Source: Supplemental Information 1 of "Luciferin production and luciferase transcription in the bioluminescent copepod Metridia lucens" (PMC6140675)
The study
The authors examine the molecular basis of light production in Metridia lucens, a small marine planktonic crustacean already known to be bioluminescent. They sequence its transcriptome to search for genes related to light production, and use isotope feeding with mass spectrometry to ask where its light-producing substrate comes from.

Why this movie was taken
It documents the living animals and their light production. Wild-type copepods were netted in Cape Cod Bay; laboratory cultures were kept at 8 °C. Adult females are 2.4–3.0 mm long, males 1.8–2.5 mm. It is a single view with two successive parts: specimens under normal light, then a dark part for viewing light from the animals themselves. The paper mentions no dye or fluorescent marker for this filming. How the animals were stimulated, if at all, is not stated, nor are their sex, the frame rate or the scale; the two frames checked show no clock or scale bar.

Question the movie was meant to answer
What do the live copepods look like and do under normal light, and what light, if any, can be seen in the dark, where, and how does it change over time?

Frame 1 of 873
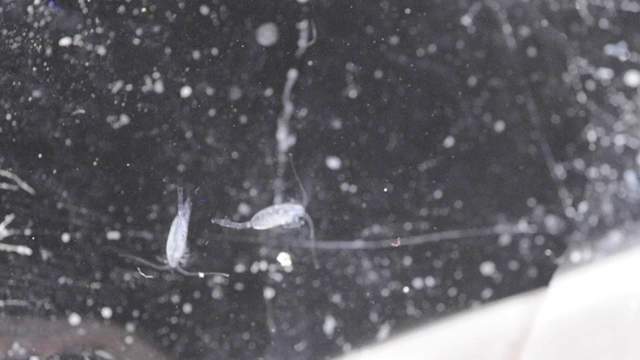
The animals are *Metridia lucens*, calanoid copepods with a compact oval prosome carrying the head and swimming legs, a narrow urosome ending in the forked caudal rami, and a pair of long antennules. Antennules in copepods sense water movement and help slow sinking, while the mouthparts and legs drive feeding, cruising and escape jumps. Work on *Metridia* shows that epidermal glands, mainly on the head and urosome, release a secreted luciferase together with its substrate, coelenterazine. Oxygen in seawater oxidises the coelenterazine, so light can continue outside the body, probably as a distraction for predators. The study asks which genes support this chemistry and where the substrate comes from; the film will test whether these animals glow, where and for how long.

For now the copepods are under external light, and their translucent bodies show by scattering it, so any luminescence would be masked. Two whole animals are visible with bodies apparently intact: one is head-down in the view with both antennules spread wide, the other lies roughly at right angles to it with its urosome trailing straight behind. The spread antennules fit a resting or slowly drifting posture rather than an escape jump, when copepods fold them back, but a single frame cannot establish movement.

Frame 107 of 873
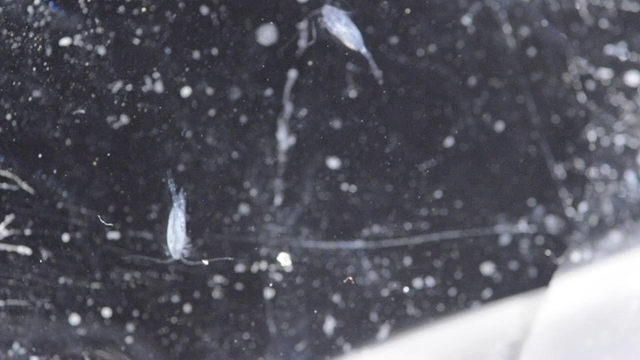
One copepod is cruising slowly, head first, and steering through a broad turn. It covers roughly three body lengths at a fairly even pace, with its heading swinging smoothly through more than a right angle and its urosome trailing behind. The antennules stay mostly extended, and no abrupt displacement appears. In other calanoids cruising is driven by rapid beating of the cephalic appendages, whereas escapes are far faster and powered by strong strokes (PMC11567967). The hazy fringe of appendages beside its head fits that beating, though single strokes are not resolved. My earlier link between spread antennules and resting was therefore too narrow, since this animal cruises with them out.

The other copepod stays almost in place, antennules spread, but it is active. Twice, near frames 37 and 79, its urosome bends sharply aside and straightens again within about six frames, while the prosome hardly moves. This may be grooming or a postural adjustment. Loose particles nearby drift in different directions, so the water is circulating, possibly stirred by the animals. External light still hides any luminescence.

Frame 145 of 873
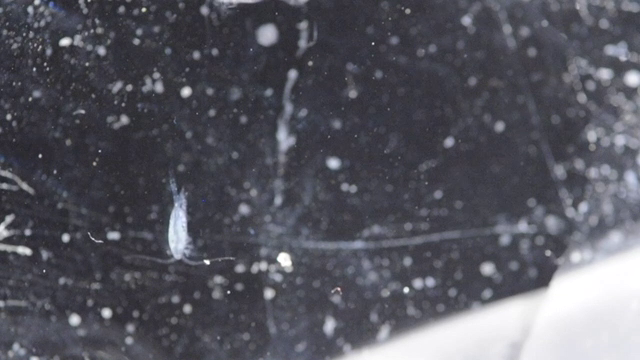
The cruising copepod keeps gliding at a similar slow pace and continues the same turn. Its body swings from oblique to nearly crosswise as it leaves the view, with only an edge of it remaining. It shows no sudden displacement, which still fits propulsion by continuous beating of the head appendages rather than power strokes of the swimming legs.

The second copepod holds its place, head-down in the view with antennules spread, while two loose particles nearby drift steadily the same way. It is therefore not simply carried by the water. It may be resting against a surface, or it may be offsetting the drift with small appendage strokes that are not resolved here. Its urosome flicks aside once more and straightens within about six frames (123–127), again without moving the body far. This is the third flick, and each has come a little over 40 frames after the last, so it looks like a repeated behaviour, perhaps grooming or postural adjustment, rather than a single response. External light still masks any glow.

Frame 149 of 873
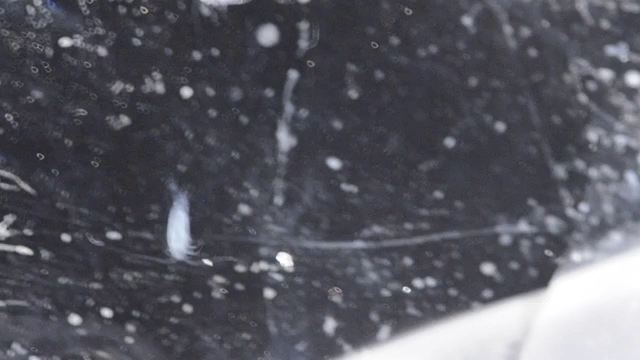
The remaining copepod makes no escape jump over this very short interval. It stays head-down in the same place, with its body axis unchanged and no sign of the sudden displacement that swimming-leg power strokes would produce. The whole scene, including material fixed in the background, is smeared together and then returns to almost the same position, so the camera or the vessel was shaken. The fainter antennules and fuzzy urosome therefore cannot be read as folding or flicking.

If the vessel itself was jolted, the water may have carried a mechanical stimulus. Setae on copepod antennules are known to detect such disturbances and can trigger very fast escapes. No such response is visible here, perhaps because the animal moved with the surrounding water, or because only the camera shook. Fine strands beside the head may be beating feeding appendages, but the blur prevents a firm reading. External light still masks any glow, so this says nothing about whether luminescence was triggered.

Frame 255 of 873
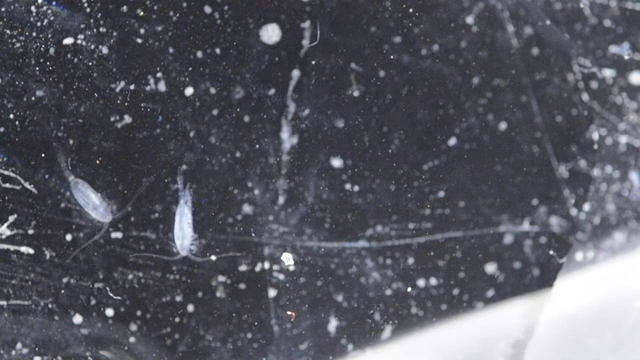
The cruising copepod turns back and swims fully into view again, head first. An edge of it stayed in sight throughout, so this is the same animal completing a loop. It glides about two and a half body lengths, slowing to about half its pace by the end, while its heading swings smoothly through more than a right angle. The antennules stay spread and the urosome trails. The fringe of mouthparts and legs shows along the inner side of the turn, then is mostly hidden, so the animal may also be rolling. Looping like this suits *Metridia*, which is known to feed while cruising, but no capture is visible.

It ends within about a body length of the stationary copepod, which shows no escape jump. Slow swimming probably disturbs the water too little to trigger one. The stationary animal keeps flicking its urosome, near frames 157, 185, 215 and 249, so roughly every 30 frames. Because these flicks began long before the other animal drew near, they are probably a routine movement rather than a reaction to it. Its antennules are sharply visible and still spread, confirming that their earlier faintness was blur. External light still masks any glow.

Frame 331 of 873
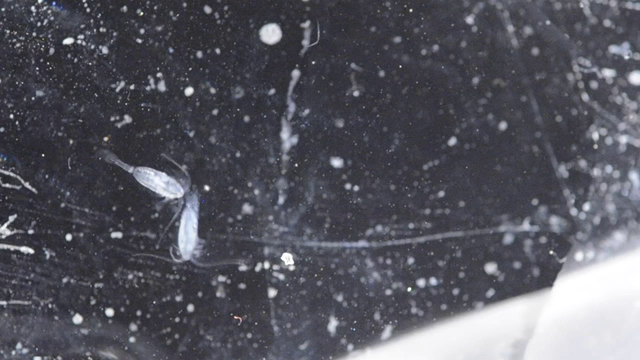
The cruising copepod reaches its neighbour, slows sharply with its head beside the other's urosome (by about frame 291), and later gives a sudden kick. Its urosome curls, and then within about two frames (317–319) its body smears and swings round the head, which stays in place. The turn from before to after is roughly 30°. This fits a brief power stroke that rotated the animal instead of carrying it off, though no stroke is resolved. The fringe of appendages has moved to its other side, supporting a roll, and its antennules end swept partly backward.

The stationary copepod flicks its urosome as the other closes in, but does not leave. At about the moment of the kick a bright particle comes off its antennule and travels along its flank to the urosome within some 14 frames. Meanwhile a small curved filament ahead of it speeds up and is drawn in until it lies against the base of its antennule. Together these show water moving past the head toward the tail, as the beating feeding limbs of calanoids produce.

In other calanoids, males seize females near the urosome when mating; here the sexes are unknown and no grasp is resolved, so a chance encounter is equally possible. External light still masks any glow.

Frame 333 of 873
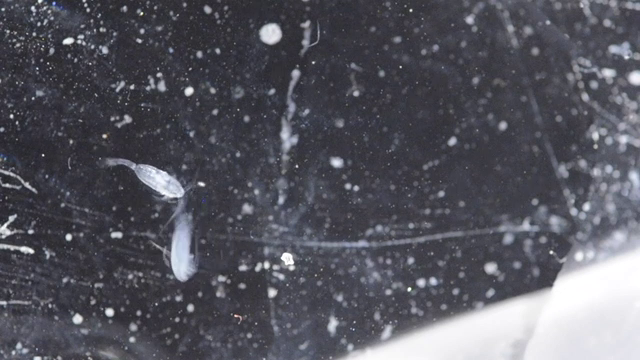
The formerly stationary copepod now launches what looks like an escape jump, away from the neighbour at its tail. Its body shifts head first by roughly two-fifths of a prosome length over just two frames and smears along its own axis, while the background and the neighbour's prosome stay sharp, so this is not another shake. Its antennules, spread wide before, now lie back along the body. In other calanoids this folding cuts drag as the swimming legs deliver rapid power strokes, though those strokes are not resolved here.

Two triggers are possible. The neighbour lies against its urosome and has recently kicked, and the small filament carried in by its own current has just touched the antennule base, where setae sense contact and flow. The jump follows the filament's arrival within a few frames, so I would not credit the neighbour alone. The neighbour stays in place, its urosome bending and its antennules swinging forward, perhaps partly drawn by the wake; a nearby particle also shifts and blurs. That it is not dragged along argues against a firm mating grasp. External light still hides any defensive luminescence.

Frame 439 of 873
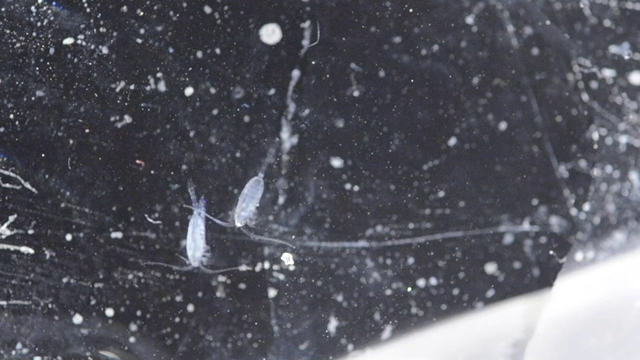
The formerly stationary copepod does not get away. Its lunge ends at once, and within about ten frames its body has fallen back over roughly two-thirds of the distance, with its antennules spread again. The neighbour's head shifts tailward over the same frames, so the two may be pulling on each other; a surface, entangled setae or moving water could also explain the recoil. The curved filament, and later a loose reddish particle, pass from the animal's head to beyond its tail. This supports a limb-driven backward current, whose thrust would move a free animal forward unless drag or weight balanced it.

The neighbour first lingers with its head at the other's urosome, then pivots more quickly through about a right angle and draws alongside. One of its antennules overlaps the urosome region through most of this. In other calanoids, males seize females with a hinged antennule, but here it ends extended with no clasp resolved, so contact, tangling or overlap in depth all remain possible. External light still masks any glow.

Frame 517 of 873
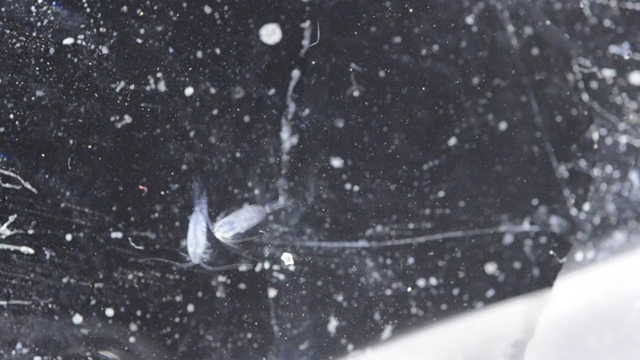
The two copepods now look physically linked, and the link lasts. The neighbour pivots slowly around its head, staying beside the other's tail end, while one of its antennules keeps reaching the same urosome region. Chance overlap at different depths would be unlikely to survive that turning, so contact or tangling now seems more likely. In other calanoids, males hold females near the urosome with a hinged antennule, but neither the sexes nor a clasp is visible here, so capture remains a guess.

The slow pivot then gives way to a sudden effort. The neighbour's free antennule curls in and ends folded back along its smeared body, which swings further and draws its head against the other's flank. This fits a swimming-leg stroke turned into rotation by the tethered antennule, though the legs are not resolved.

The head-down copepod's urosome bends and then blurs, from its own flicking or from being pulled, but its prosome stays put and its antennules stay spread. External light still masks any luminescence.

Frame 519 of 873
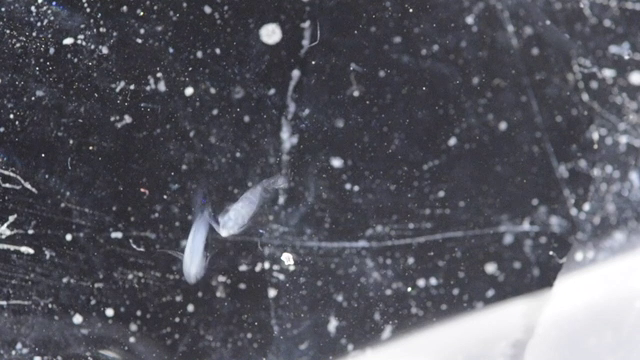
The head-down copepod now lunges again, repeating its earlier escape-like response. Over two frames its prosome shoots head first by nearly half its own length and smears along its axis, while its antennules sweep from fully spread to folded back. Background particles stay sharp, so the motion is its own. Swimming-leg power strokes probably drive it, though they are not resolved, and the neighbour's jolt beside its flank just before is a likely trigger.

The neighbour's antennule still crosses to the lunging animal's rear, but it keeps the same line as before the lunge. It is not drawn out along the path of the jump, and only the point where the moving body covers it has shifted. That fits the body sliding past the antennule better than pulling on it, so the case for a firm hold or a male's grasp is weaker, although light contact remains possible. The neighbour's head stays nearly in place while its body and urosome swing further round, from the wake or its own continuing stroke. External light still masks any luminescence this disturbance might provoke.

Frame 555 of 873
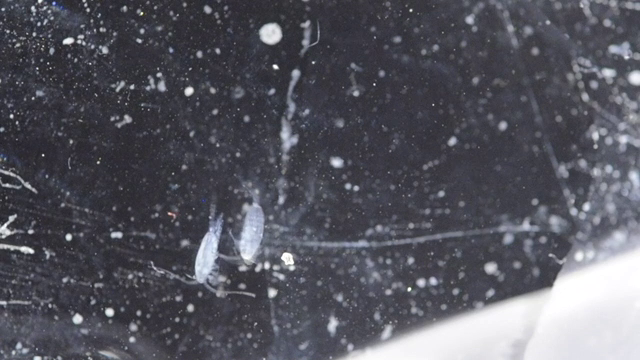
The apparent link fails at once, and both copepods make fresh efforts. Just after the lunge the neighbour's antennule stands out straight and free, with a clear gap between it and the other animal's tail. The neighbour then jumps too: its body smears (frame 523), and by 525 it lies alongside, also head-down, with its head level with the other's.

Meanwhile the head-down copepod falls back by nearly half its prosome length, to about where its lunge began. The neighbour's free antennule can hardly have pulled it there, so another tether or the water set moving by the neighbour's jump is likelier. For a few frames the antennules and feeding limbs of the two overlap between their heads. Then the head-down animal smears along its axis again (531–533), fitting a second swimming-leg stroke. This one leaves it displaced forward, slightly tilted, with antennules spread.

A reddish particle nearby moves quickly at first and then almost stops, as expected if the stirred water is losing its momentum. The neighbour's urosome blurs, then stays bent aside before partly straightening, probably helping to steady it. One antennule again reaches the other animal, now at the prosome flank, which fits brushing or overlap rather than a fixed hold. External light still masks any luminescence.

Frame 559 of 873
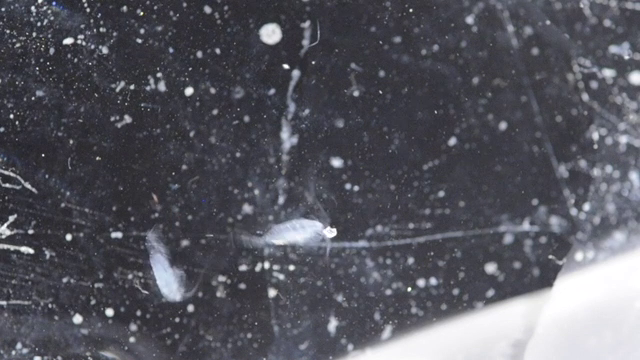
Both copepods now burst apart in what look like escape jumps, and the neighbour seems to begin first. At the start of the interval its outer antennule has already gone from its spread position, limbs project from its side and its outline softens, while the head-down animal is still sharp with both antennules out. By two frames later the head-down animal has shot forward by roughly two-thirds of a prosome length, with its antennules gone from view, and the neighbour is smeared into a wide swing that carries it more than a body length away. The neighbour's start probably startled the other through its wake or contact, though both could have responded to a shared disturbance. Swimming-leg strokes probably drive this, though none is resolved.

The burst then gives way to turning. Each head stays nearly in place while the rear swings round, leaving the neighbour facing away after somewhat more than a right-angle turn in all. A bright particle now lies against the neighbour's head, perhaps pushed or stuck; capture is not shown. The other animal's antennules seem to be reopening.

More than a prosome length now separates them with no bridging antennule, so a lasting link or mating grasp looks wrong; brief tangling remains possible. External light still masks any luminescence.

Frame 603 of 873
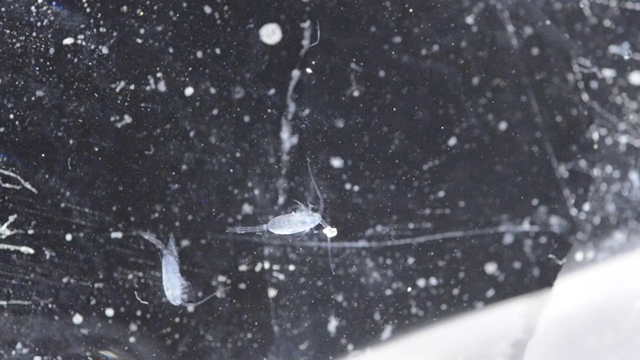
Both copepods stop abruptly after the burst and go quiet. Their bodies are sharp by the next sampled moment and then barely move, so the escape was a short burst rather than sustained flight. The reddish particle beyond the head-down animal's tail drifts a little farther tailward, then almost stops, as expected when viscosity damps a brief wake.

The neighbour's bent urosome straightens over the first part of the interval, its body levels slightly and its antennules stay spread, ready to sense flow again. The bright particle remains beside its head and antennule base without being visibly handled, so adhesion or simple contact is likelier than feeding.

The head-down copepod now lies more side-on, with its urosome held bent away from a pointed bundle at the rear of its prosome. This bundle is probably its swimming legs, swept back as after a power stroke. Why it holds this pose is unclear; fatigue, entanglement or pressure against a surface are possible. External light still masks any luminescence.

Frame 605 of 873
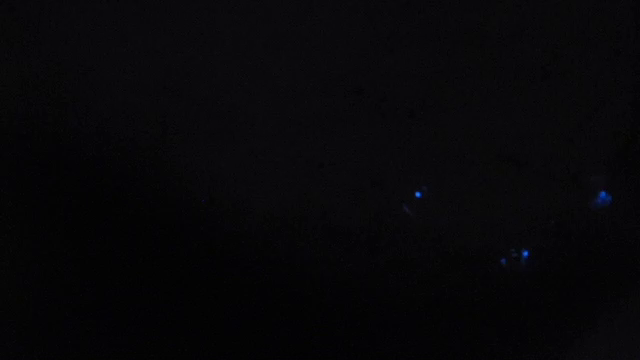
The copepods are now seen by their own light. The film cuts to the dark part, where at least three compact sources shine far above the faint residual light, although the suspended particles that scattered so brightly before are almost lost. That makes reflection an unlikely source for the strongest spots, and luminescence the likely one. In *Metridia*, light comes from luciferase oxidising coelenterazine discharged from epidermal glands.

The glow is patchy rather than body-wide. One source holds a strong and a weaker point with faint marks between them, perhaps gland groups at two ends of one animal. Another is broader and lumpy, which could be several glands, secretion spreading into the water or defocus. No body outlines confirm these assignments, and a pale streak beside the third source may be reflected light.

The sources are already lit when the dark part opens and barely change by the next frame, so their onset and trigger are unseen. Because this is a separate sequence, the glow cannot be tied to the earlier escape jumps or to those two animals.

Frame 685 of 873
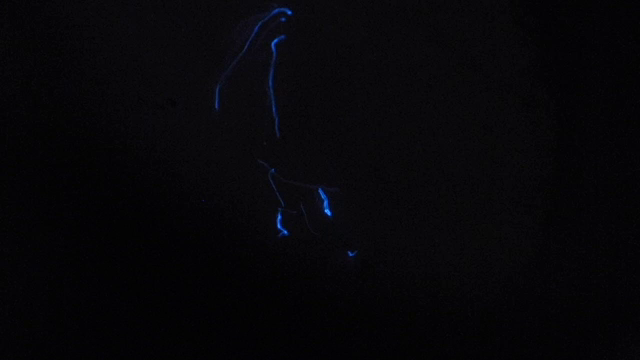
Light production comes as separate discharges rather than a steady glow, and the discharges differ in length. Of the three lit sources, the broad one falls to about a fifth within four frames, while the other two take about ten, and all are gone by frame 617. Two new ones light at 619 and last about 26 frames, one of them brightening again on the way before both dwindle out. They keep their place relative to the background, so these animals probably stayed put while their chemistry ran down. The earlier pale streak outlasting the glow supports reflection from a body. Near darkness follows for about 28 frames before a much larger burst.

The unequal fading may reflect different amounts released or diluted, or different enzymes: in *Metridia pacifica* one luciferase is associated with sharp emission and another with slower, longer-lasting light (PMC12902078). No lasting luminous cloud is resolved.

In the burst, light is drawn into long tracks, probably by glowing copepods darting within one exposure. The tracks differ in length and direction, while one source barely moves, so camera shake alone cannot explain them. Roughly paired tracks may trace two gland groups on one animal; trailing secretion is another possibility. Elsewhere, *Metridia* discharges light when disturbed and escaping, but no stimulus is visible here.

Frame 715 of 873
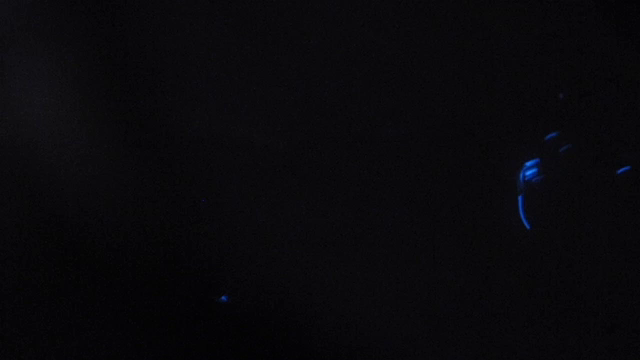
The copepods keep discharging in repeated, local bursts rather than one synchronized flash. Tight clusters brighten, long tracks follow, two separate clusters flare, and these shrink to smaller points before another strong flare and a final curved track. Different glands or animals probably fire in turn, each pulse fading as coelenterazine is consumed or diluted. The halo around the strongest flare may be secretion or simply glare.

The clearest hint of release outside the body comes late. A loose group of points left beside an earlier flare keeps roughly the same arrangement while it dims, even as a stronger source flares next to it and then streaks. These may be luminous droplets left in the water, potential decoys for predators, although glands on a stationary animal could look similar.

The residual-light pattern shifts, so camera or vessel movement contributes to the tracks, and I should be more cautious about reading them as darting. Their differing shapes still suggest some independent movement of animals or stirred water.

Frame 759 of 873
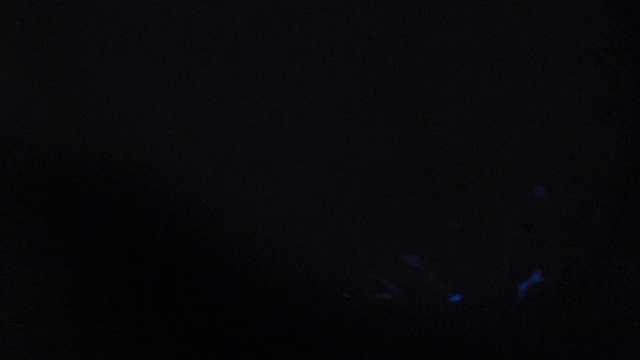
The copepods keep firing separate discharges, with a near-dark lull between them. A strong moving burst dies to one faint spot, then compact sources flare again, so some glands in the group still hold luciferase and coelenterazine. Whether the same glands refire or fresh ones take over cannot be told without body outlines.

The case for darting animals recovers somewhat. Long paired tracks appear, twice, while other sources in the same exposure stay compact or leave only short dashes, which shared camera or vessel motion cannot explain. Their parallel course fits two gland groups carried on one swimming body. Later, a cluster of short dashes all points the same way, so there shared motion is likely.

By the end the light is much weaker and scattered among several small sources. Faint bands run between some spots and may be secretion left in the water, as known for *Metridia*, but blur of moving glands could look the same. No trigger is visible.

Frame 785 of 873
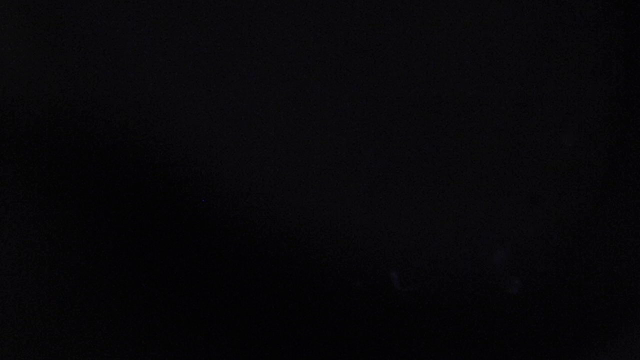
The copepods recover from the weak lull with a new round of discharges, again firing separately. A large two-part burst in open water soon resolves into separate sources that take different courses. One fades to a faint spot over about ten frames. The other dims, then brightens again nearly fourfold within two frames and is drawn into a streak toward the dark margin, before open water is almost dark by about frame 773. That streak fits a glowing animal darting off while it discharges again. The source farthest from the others trails a dimmer tail, which could be luminous secretion left in the water, as known for *Metridia*, or a moving gland.

Near the darker margin, one cluster holds about the same place and emits longer. It shows two or three closely set parts, brightens and falls by about frame 771, then flares again to a higher peak near 775 and stays lit until 783, when it drops out almost at once. Renewed release from the same animal's glands would explain this, although a second animal alongside could do the same. A neighbouring pair of parallel dashes, longer than those around it, fits two gland groups on one moving body.

Only a few barely detectable spots remain at the end. The abrupt end could be glands shutting off or turning from view as well as substrate running out. Because earlier lulls were followed by new bursts, this dimming need not mean the glands are exhausted. No trigger is visible.

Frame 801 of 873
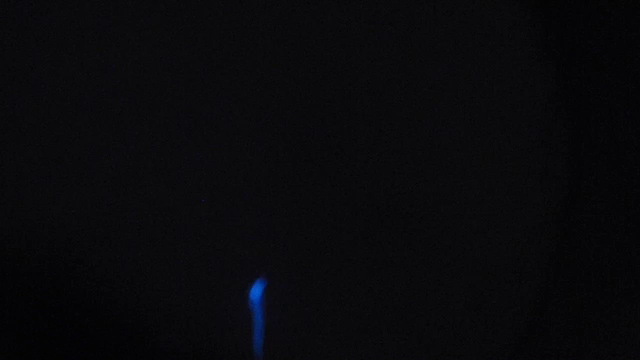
Another round of discharge follows the lull, so the earlier dimming was indeed not exhaustion. Within three frames several tracks and compact sources light up together, then most fade over the next five, as expected when coelenterazine is consumed or diluted. One source persists, or one close to it relights, and then flares strongly. Renewed release by one animal would explain this, though no body outline confirms it.

The case for luminous secretion left in the water is now stronger. A faint oblique streak beside the first burst appears to persist, dimmer, in much the same place five frames later, which motion blur of a gland would hardly do. The strong flare then has a dim tail, and five frames later the head is weaker but the tail is brighter, fitting luciferase and coelenterazine released as a plume that keeps reacting with oxygen. The background shifts throughout, so a moving gland or shared motion could still contribute. No trigger is visible.

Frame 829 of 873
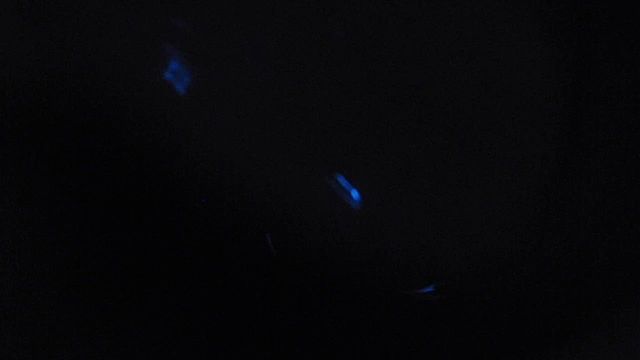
The copepods renew their discharge once more while the last flare runs down. That flare shrinks within five frames to a round spot without a tail, then to a faint streak. I leaned too far towards a plume: released luciferase and coelenterazine should not vanish before the head, so the tail was more likely movement of a glowing gland, or of the view.

A new strong source then lights, with smaller ones near the dark margin. The view shifts widely, but probably the same strong source develops two lobes and ends as a broader, dimmer, lumpy patch. Spreading secretion could do this, as could several glands smeared by motion. Near the margin, a weak spot gives way to a bright curved track, so release there is probably renewed.

By the end a bright pair of parallel tracks, fitting two gland groups on one body, and a separate forked streak point different ways, so shared motion alone is unlikely. The view's shifts suggest handling that might have stimulated the animals, but no trigger is shown.

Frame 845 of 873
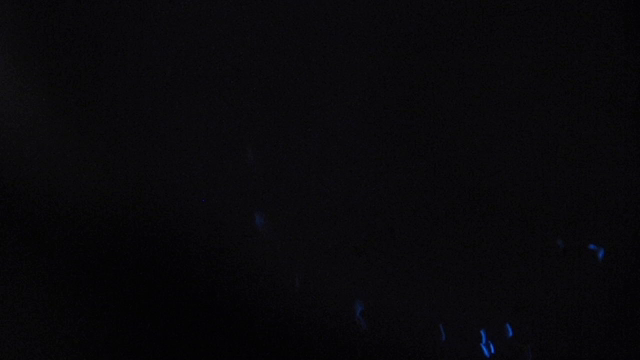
Another strong round of discharge breaks out, and one glowing copepod probably darts through open water while still emitting. A large paired burst appears within three frames. Five frames later a long, gently curved track lies farther along the same line, and a smaller source then remains near its end by the dark margin. Other sources stay compact during that long track, so shared motion cannot explain it; this fits light discharged during escape, though no body or trigger is visible.

Near the margin, fine concentric arcs surround brighter curved streaks. They may be luminous secretion swirled by an animal or by stirred water, but glands on turning bodies could look similar. The view then shifts past them, so their loss is not evidence of fading.

The lumpy patch contracts and dims in place, which weakens my earlier suggestion that it was spreading secretion. By the end several weaker sources remain lit, so the group is still emitting as the burst declines, probably through substrate consumption or dilution.

